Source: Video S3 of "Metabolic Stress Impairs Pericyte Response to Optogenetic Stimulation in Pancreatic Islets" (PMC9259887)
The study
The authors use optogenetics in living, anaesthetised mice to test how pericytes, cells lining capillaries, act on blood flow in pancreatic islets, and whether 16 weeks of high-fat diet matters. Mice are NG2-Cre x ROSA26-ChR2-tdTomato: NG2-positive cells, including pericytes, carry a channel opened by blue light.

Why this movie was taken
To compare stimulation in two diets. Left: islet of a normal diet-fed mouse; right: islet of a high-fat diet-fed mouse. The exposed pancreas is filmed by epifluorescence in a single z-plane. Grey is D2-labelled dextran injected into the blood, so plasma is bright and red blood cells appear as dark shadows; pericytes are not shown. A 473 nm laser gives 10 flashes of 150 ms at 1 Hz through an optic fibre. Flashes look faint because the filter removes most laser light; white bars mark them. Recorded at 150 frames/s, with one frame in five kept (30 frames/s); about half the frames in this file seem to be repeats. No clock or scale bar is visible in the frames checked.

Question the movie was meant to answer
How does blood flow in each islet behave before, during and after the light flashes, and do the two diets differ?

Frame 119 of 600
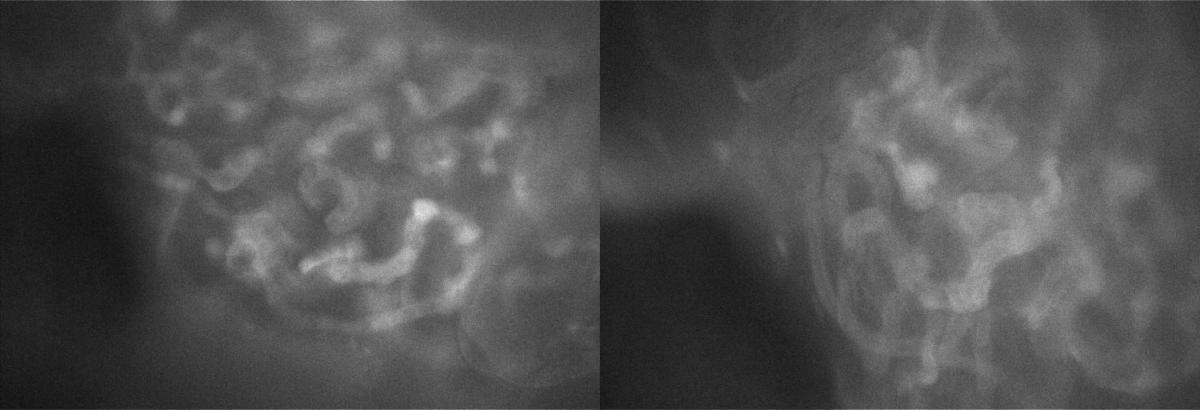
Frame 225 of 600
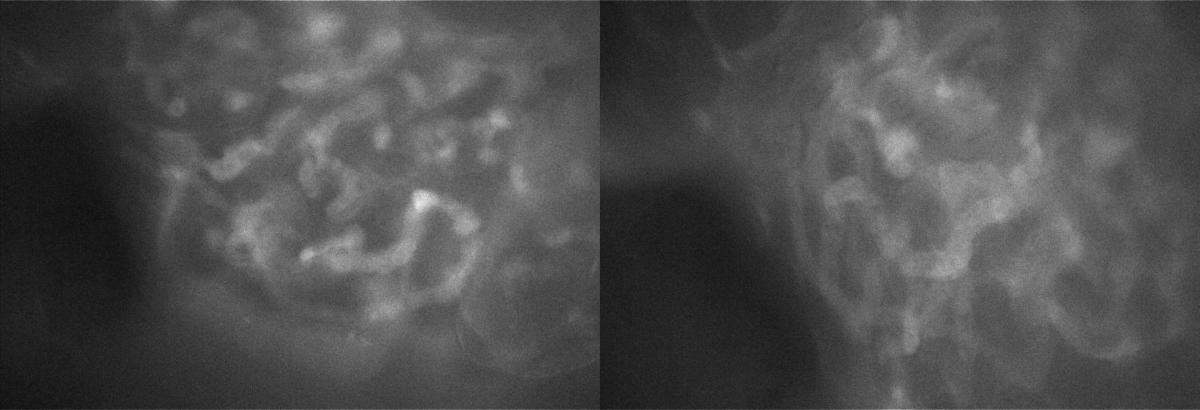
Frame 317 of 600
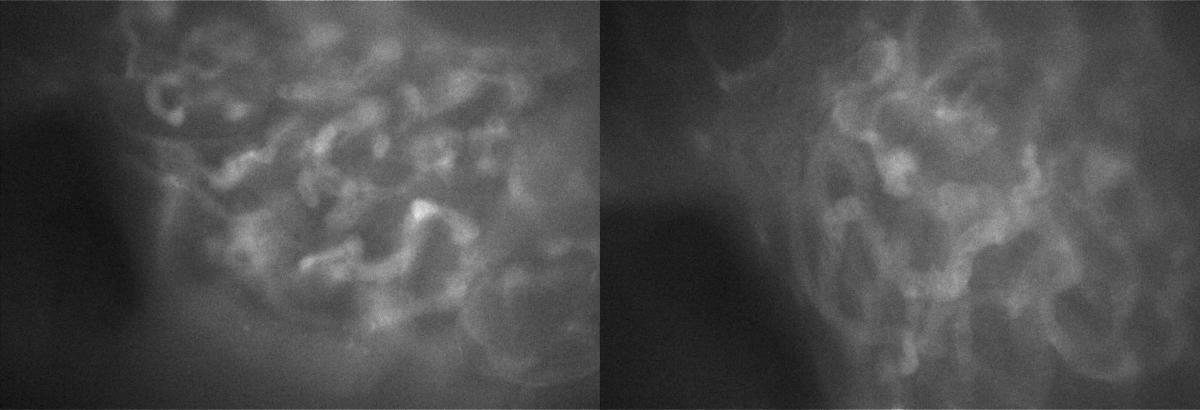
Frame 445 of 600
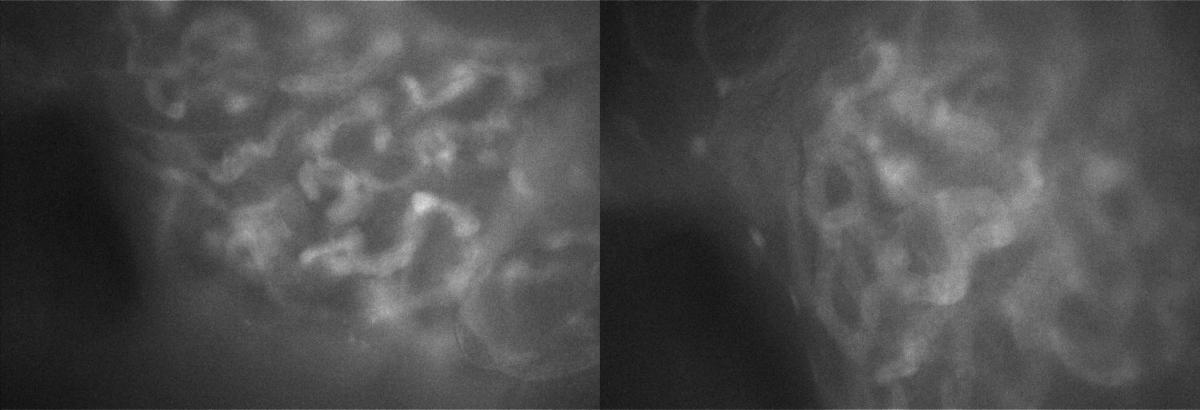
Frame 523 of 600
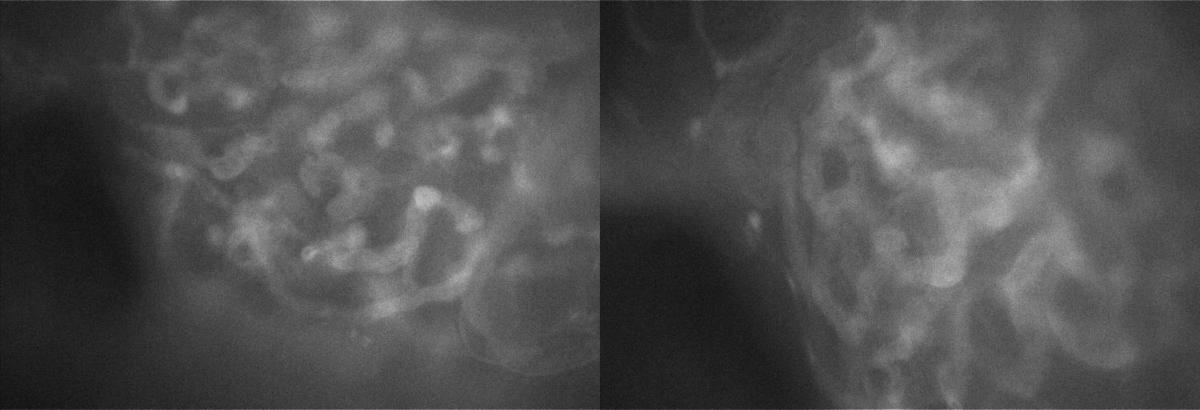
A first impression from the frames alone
Red-cell flow nearly stops while the visible capillaries stay open, filled and almost unchanged in calibre. Frames: after the first flash, red cells fall to less than a tenth of resting speed, yet dextran-bearing plasma still fills the networks and the widths that could be judged change by no more than about a tenth. Established: narrowing raises resistance steeply, but a change this small along these segments is unlikely to give a near-stop. Inference: the controlling resistance is probably out of view, at the feeding arteriole or capillary entrances, or less likely at a venous outlet. The slight slimming of the bent capillary argues mildly against outflow block, which should distend the capillaries. A pericyte explanation would need short, focal pinches that this blurred single plane cannot resolve.

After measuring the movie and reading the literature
Islet blood flow collapses before visible narrowing
In one normal-diet and one high-fat-diet mouse islet, light on contractile vessel cells slowed blood to about a third of its resting speed or less in all eight vessels tracked while average vessel width had barely changed; why is untested, though a tap located elsewhere, such as a feeding vessel, is somewhat favoured.

The decisive test, imaging the feeding arteriole and mural cells, cannot be run on these movies, and blur may hide the 7% narrowing the paper reports. What follows is a timing result, not a located cause.

Light that depolarises NG2-lineage cells slowed blood in 8 of 8 vessels tracked in two islets. By frames 145-176 speeds were 2-35% of rest, and by 177-207 they were 2-14%. Arrest was not general: by frames 391-430, 5 of 8 vessels were below a tenth of rest, including all three in the high-fat islet, while three normal-diet vessels kept 17-59%. The high-fat vessels slowed and recovered more gradually, as in the paper's Fig. 3E. The unstimulated Video 1 shows no such collapse.

Calibre lagged flow. In frames 145-176 median width was within 3% of baseline in 7 of 8 vessels and 5% lower in one; an imposed 7% rescaling was recovered. That control scales blur as well, so it overstates sensitivity: confocal lumens average about 7 and 9 µm, against 10-17 µm measured here. Narrowing did appear later, by 10-16% in 4 of 8 vessels, two of them high-fat vessels after a view change, and local dips reached 0.72-0.83. 'Almost unchanged' therefore holds for the onset, less well for the end of the train.

The normal-diet islet was uneven. Three of five tracked vessels slowed, resumed around the fourth flash and slowed again, while the bent capillary stayed stopped. Two of three pairs passed a circular-shift test; the third gave p = 0.056, and the slow lower vessel also tracked one of the three, so the groups are not clean. No high-fat vessel did this; one exocrine vessel in Video 2 did something similar.

Uniform narrowing of 3-7% would by Poiseuille's law cost 11-25% of flow (inference). Together with concerted switching, this modestly favours upstream or entrance control, about 50%. Focal pericyte pinches (30%) and cell jamming in small lumens (15%) remain open; lack of distension argues against outflow block.

The source paper already reports large flow loss with about 7% narrowing, ChR2-negative controls and a smooth-muscle caveat. Brain work shows the same mismatch, with stalls and occasional speeding, and modelling invokes upstream spread; a review defends the capillary view. What remains new is small: flow is lost before narrowing is measurable, and branches differ. The first reader's observation needs narrowing to the vessels counted; its upstream inference stays plausible and untested.

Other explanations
(a) Short capillary pinches at pericytes or branch points in the network, about 30%. For: local dips, late narrowing in 4 of 8 vessels, the paper's S3D tail to about -27%. Against: early median width near baseline and concerted switching. Not excluded; pinches at entrances overlap with the favoured account.
(b) Small narrowing everywhere with lumens near red-cell size (the authors' view), about 15%. For: confocal lumens average about 7 µm in ND (S2D), and blur could hide 7%. Against: arithmetic loss too small without cell jamming; HF lumens are wider (about 9 µm) yet those vessels stop most completely.
(c) Venous outflow block, about 3%. Against: no distension during arrest.
(d) Motion, focus or laser artefact, about 2% for the slowing: red-cell streaks are followed directly, and moving and stopped vessels share one plane. Light or heat without ChR2 is opposed by the paper's controls (Fig. 3C). Focus does confound late HF calibre.

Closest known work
PMC9259887 (opened; source, nearest): same preparation and the same mismatch between large flow loss and small narrowing, as averages. Left as new: flow loss precedes measurable narrowing in time, and ND branches differ and some resume mid-train.
PMC7201096 (opened at passages; nearest outside it): ChR2 in brain pericytes, 8% narrowing, 42% slower red cells, some stalls and occasional speeding; same mismatch and heterogeneity, different organ and more pericyte-specific.
PMC5778006 (opened at passages): modelling in which velocity falls need constriction spread to upstream vessels; same argument, brain.
PMC10953087 (opened at passages): argues small capillary changes and stalling matter greatly; counter-view.
PMC8142941 (opened at passages): islet circulation models and feeding arterioles; no light-driven arrest in passages read.
PMC10378168 (opened; my search terms returned no passage). PMC6971292 (listing only): brain precapillary sphincters.

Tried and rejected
Repeated frames: none found. Blurred band beside the HF islet as a constricting arteriole: not identifiable. Dimming of the ND lower margin: haze and focus, not counted as emptying. HF widths after the view change near frame 320: not relied on. Flicker saturates, so it marks motion, not speed. Video 2 islet speeds were dominated by stationary structure, so only streaks and flicker were used. Speeds with low correlation (upper-left loop; ND sister vessels after frame 440) were not interpreted; possible steal or reversal at restart is untested. The claim that lumens are too wide for red-cell jamming was withdrawn after Fig. S2D. The circular-shift test is weak because traces are smooth and short.

